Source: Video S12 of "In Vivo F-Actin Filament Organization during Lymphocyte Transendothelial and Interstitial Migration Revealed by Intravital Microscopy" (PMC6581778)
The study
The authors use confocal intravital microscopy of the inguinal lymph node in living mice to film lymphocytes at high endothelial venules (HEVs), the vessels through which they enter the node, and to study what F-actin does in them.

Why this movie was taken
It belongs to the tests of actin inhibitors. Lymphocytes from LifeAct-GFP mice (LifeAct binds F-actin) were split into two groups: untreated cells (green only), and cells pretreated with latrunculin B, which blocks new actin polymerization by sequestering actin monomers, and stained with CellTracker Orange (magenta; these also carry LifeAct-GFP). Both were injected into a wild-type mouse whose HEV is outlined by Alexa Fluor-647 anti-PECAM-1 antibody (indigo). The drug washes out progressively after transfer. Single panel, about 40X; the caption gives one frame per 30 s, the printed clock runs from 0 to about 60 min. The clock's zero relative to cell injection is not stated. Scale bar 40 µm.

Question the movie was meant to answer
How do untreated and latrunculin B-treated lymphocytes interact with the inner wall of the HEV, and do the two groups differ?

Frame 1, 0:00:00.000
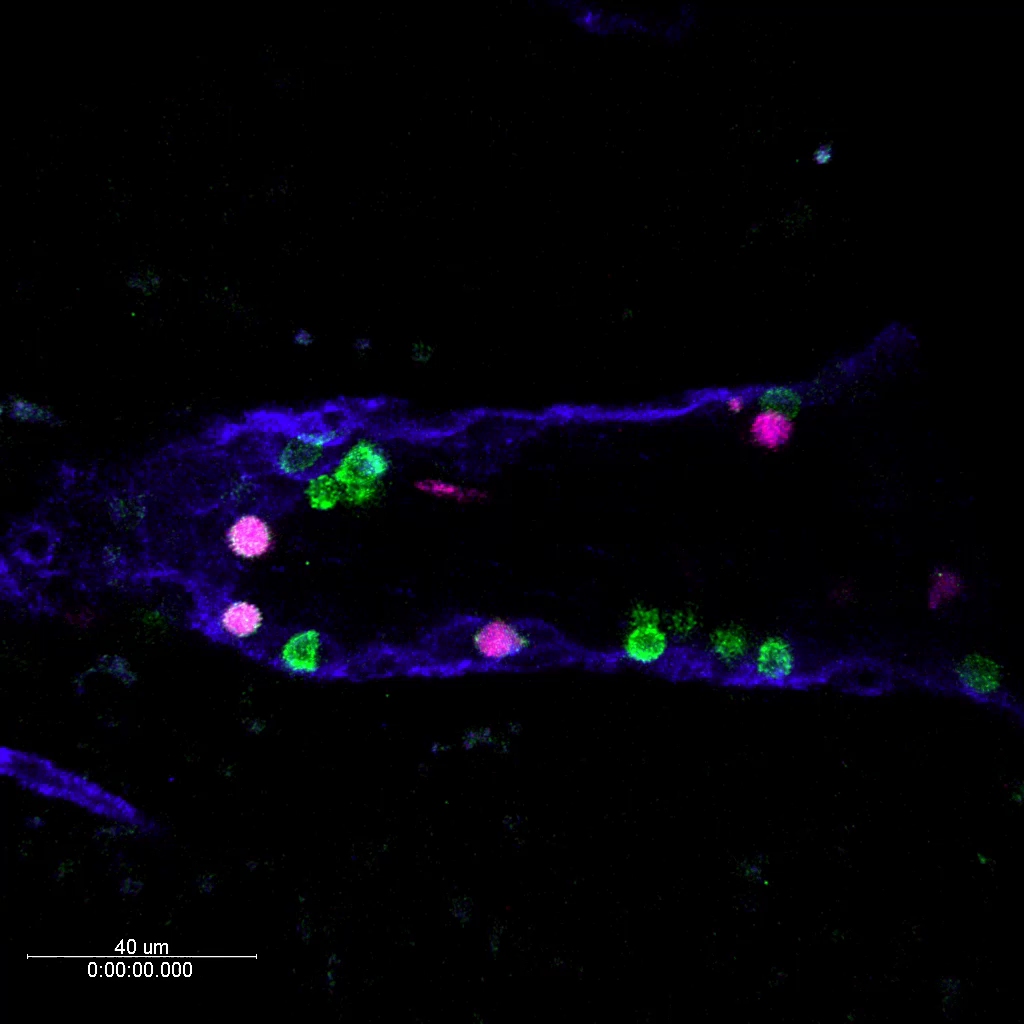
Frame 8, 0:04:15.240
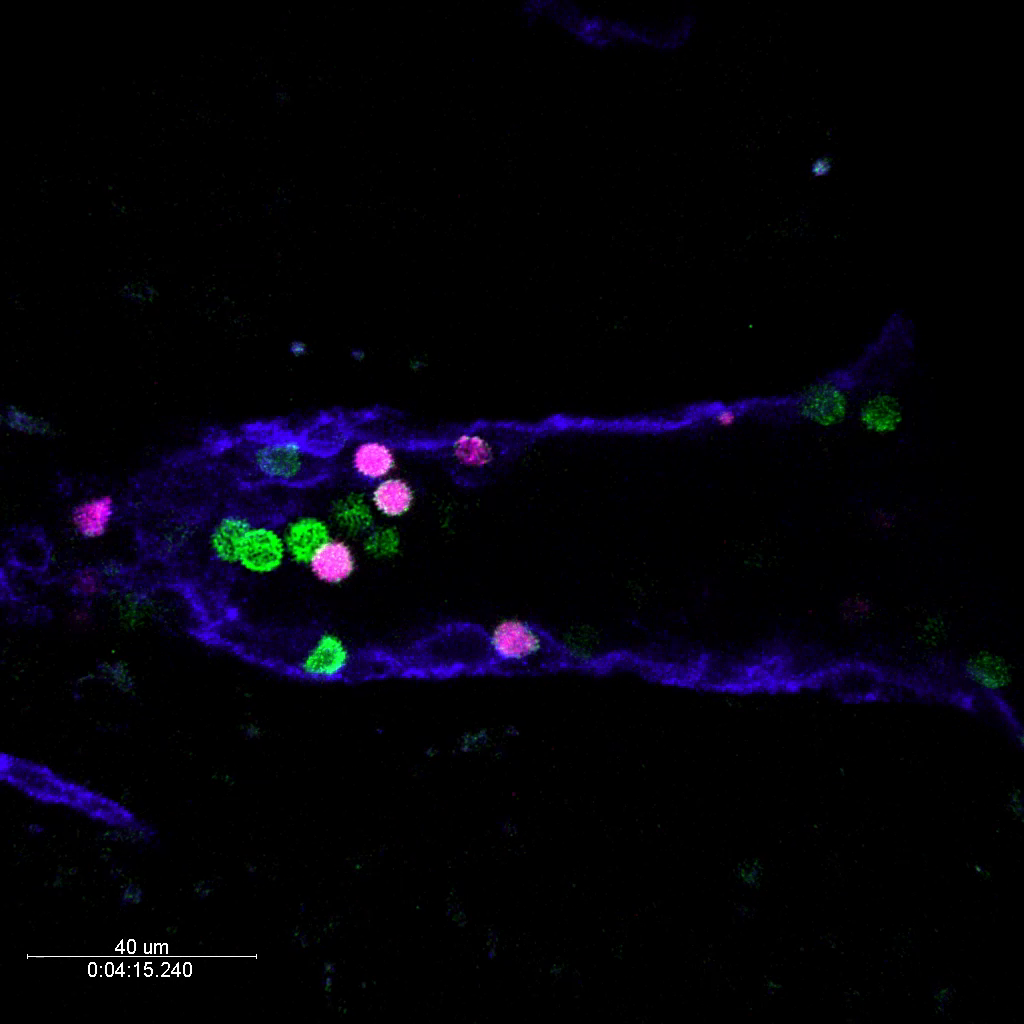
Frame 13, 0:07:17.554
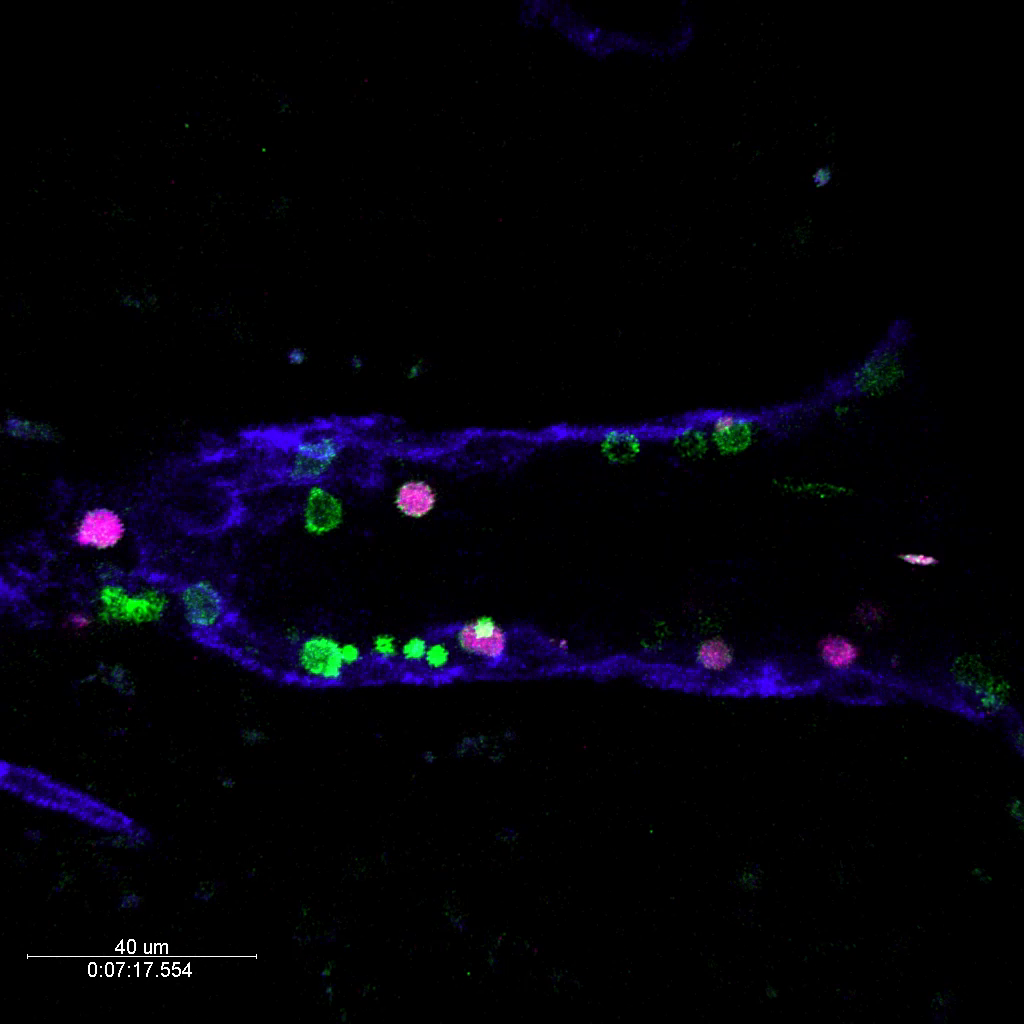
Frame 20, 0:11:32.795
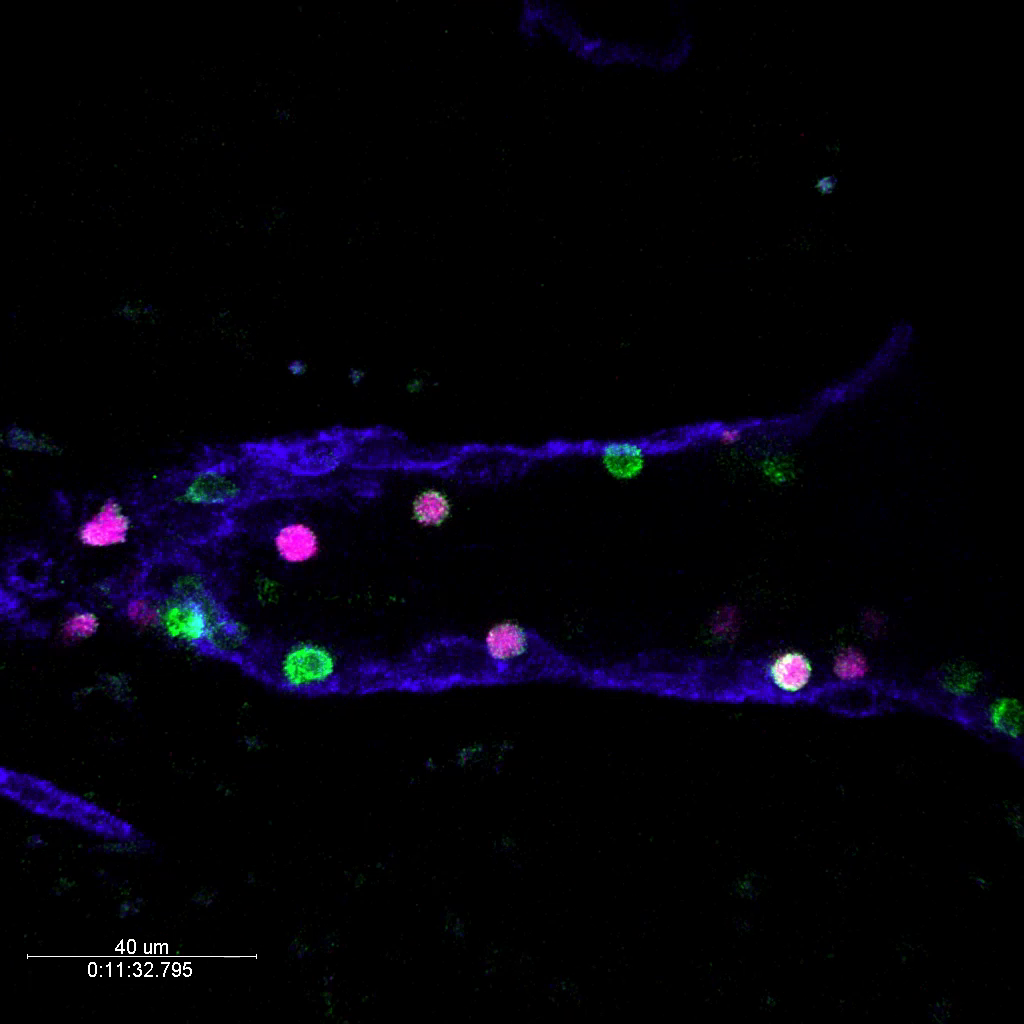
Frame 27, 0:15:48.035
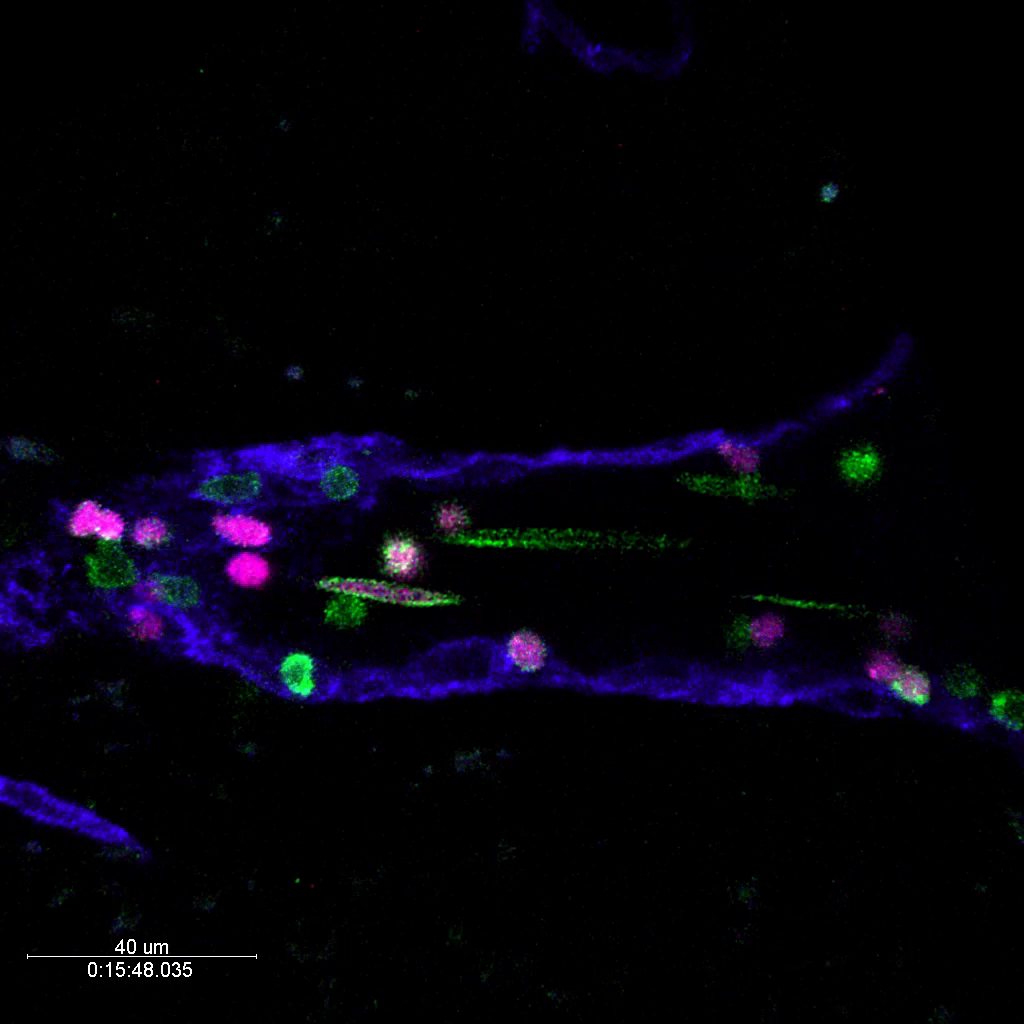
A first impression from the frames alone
One treated cell apparently stays on the wall for the whole hour: anchored, then slipping smoothly, then anchored again. Seen: a round CellTracker-positive cell keeps nearly the same position until about frame 49. It then moves steadily toward the wide end by roughly 20 µm up to about frame 78 (a little over 1 µm/min), and is again almost fixed to frame 100. The notes describe these stretches separately, and the sheets fit a single cell. Inference: with little polarity a cell can stay bound for an hour, and its grip can switch between a locked and a slowly sliding state. The slide is far slower than normal rolling and shows no lasting shape polarity. It could reflect integrin bonds turning over under load, loss of a local obstacle, or a change in flow. This is a different end state from simple detachment.

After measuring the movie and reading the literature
A drug-treated lymphocyte creeps along the wall
One lymphocyte pretreated with an actin-blocking drug apparently stayed on the lymph-node vessel wall for the whole hour, but it was not locked in place at first: it wandered back and forth, crept about 30 µm one way and then nearly stopped, which fits weak crawling somewhat better than passive slipping, although the cause was not tested.

What is missing comes first. The account rests on one cell in one movie. I could not show a cell front in a second cell, flow direction was not measured, and neither drug level nor integrin dependence can be read from these films.

The first reader saw a round latrunculin-treated lymphocyte hold the venule wall for an hour, anchored, slipping, then anchored again. It does appear to be one cell: its CellTracker signal forms an unbroken line in a kymograph of all 100 frames, and its centroid advances steadily through the risky overlap with a green cell around frames 60-67.

The first 'anchored' state is not there. I registered the PECAM-stained wall locally and subtracted its motion. The cell goes 3.6 µm one way, 6 µm back, 10 µm forward and 5 µm back, at about 0.6-1.4 µm/min. From about frame 43 to 82 it goes 29 µm towards the wide end at about 1.3 µm/min, while the wall shifts slightly the other way. It then nearly stops. The long run is real, but its speed is not new to the cell; what changes is persistence of direction.

That bears on mechanism without settling it. Slipping under flow should carry a cell one way; 2 of 5 legs are reversals. In 4 of 5 clean legs the LifeAct signal is clearly displaced towards the direction of travel (Spearman 0.58, circular-shift p about 0.01). Against this, the fifth leg lacks it, frames 68-82 show none beside a neighbour, and the cell is no more elongated in the long run than at rest. Feeble crawling remains my best guess at about even odds. The drug was washed off before injection and is expected to wear off, so recovery is plausible but untested. Topography may help: the cell crosses a bulge at about frames 47-52, yet keeps going some 20 µm beyond it.

It is probably not a latrunculin-specific state. In the second latrunculin movie, 10 of 50 long tracks last at least 45 min and 5 of these creep more than 10 µm (kymographs). Untreated and otherwise treated cells mix moving and stopping in similar fractions, 0.40-0.48. One count points the other way: only 1 of 6 long-dwelling untreated tracks creeps that far. These automatic tracks were not checked for being inside the vessel.

The paper already shows treated cells that remain attached and unpolarized, and normal crawling in these vessels is known. What is left as new is one cell's hour-long track, not a demonstrated switch in an integrin grip.

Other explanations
(1) Passive creep of bonds under shear with locked and sliding states (first reader): about 25%. For: long, nearly steady rightward run by a round cell with no lasting polarity; more track fragments have net rightward motion (15 of 22 treated, 11 of 15 untreated). Against: 2 reversals in 5 legs and the GFP side that follows direction in 4 of 5. That rightward is downstream is only inferred from the vessel widening.
(2) Release from a local obstacle/topography: about 15%, not exclusive. For: the cell begins in the saddle beside PECAM-outlined domes, crosses one at about frames 47-52 and descends its right side. Against: it continues about 20 µm beyond.
(3) Pushing or dragging by a neighbour: about 3% for the whole run. For: a green cell runs in parallel with it in about frames 66-82. Against: the run begins about 17 frames before contact.
(4) Tissue drift or a splice as cause of the long run: rejected.
(5) Cell replaced during the overlap, frames 61-65: about 5%.

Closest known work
Nearest opened: PMC6581778 (source): same experiment; persistence of unpolarized treated cells is shown; left as new is only the hour-long track of 1 cell with reversals, a 29 µm run and a near-stop. PMC9715433 (opened by passages): untreated T and B cells in HEVs show adhesion, intraluminal crawling, then trans-endothelial migration; speeds of 5.3 (T) and 4.1 (B) µm/min are for the perivascular channel, not the lumen, and cells are untreated. Abstracts only: PMC8202084 (ARPC1B-deficient neutrophils, defective lateral motility under flow); PMC13741953 (upstream migration on ICAM-1 through LFA-1). Searches for creep or slow slip of latrunculin-treated adherent lymphocytes gave no direct match; they cover only openly licensed titles and abstracts.

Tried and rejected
Tissue drift as cause (rejected). Cell swap (not seen). Skew as polarity marker (rho 0.07). 
Treated versus untreated in the main movie: median maximum 8-frame speed 0.77 (22 treated track fragments) versus 0.65 µm/min (15 untreated); no test made. The 22 include the focal cell twice (frames 11-60, 61-100) and, from its position, probably a stationary bright speck outside the vessel, so they are not 22 cells. 
GFP front in a second cell (mmc14): tracker took the wrong cell, missing in 137 of 160 frames; rho 0.21, p 0.33; discarded, so untested. 
Switching as a latrunculin mark: tracks of >=15 min having both a fast and a near-zero 8-min window: 0.46 of 50 (mmc14), 0.42 of 57 (mmc3, untreated), 0.48 of 95 (mmc15), 0.40 of 30 (mmc16): no latrunculin-specific excess. Against that reading, long-dwelling creepers were 5 of 10 in mmc14 but 1 of 6 in untreated mmc3; too few to decide, not tested. Limits: drift not removed, parenchymal cells included, mmc15 was given a 60 µm bar but its bar is 70 µm (speeds about 14% low), mmc16 bar not checked.

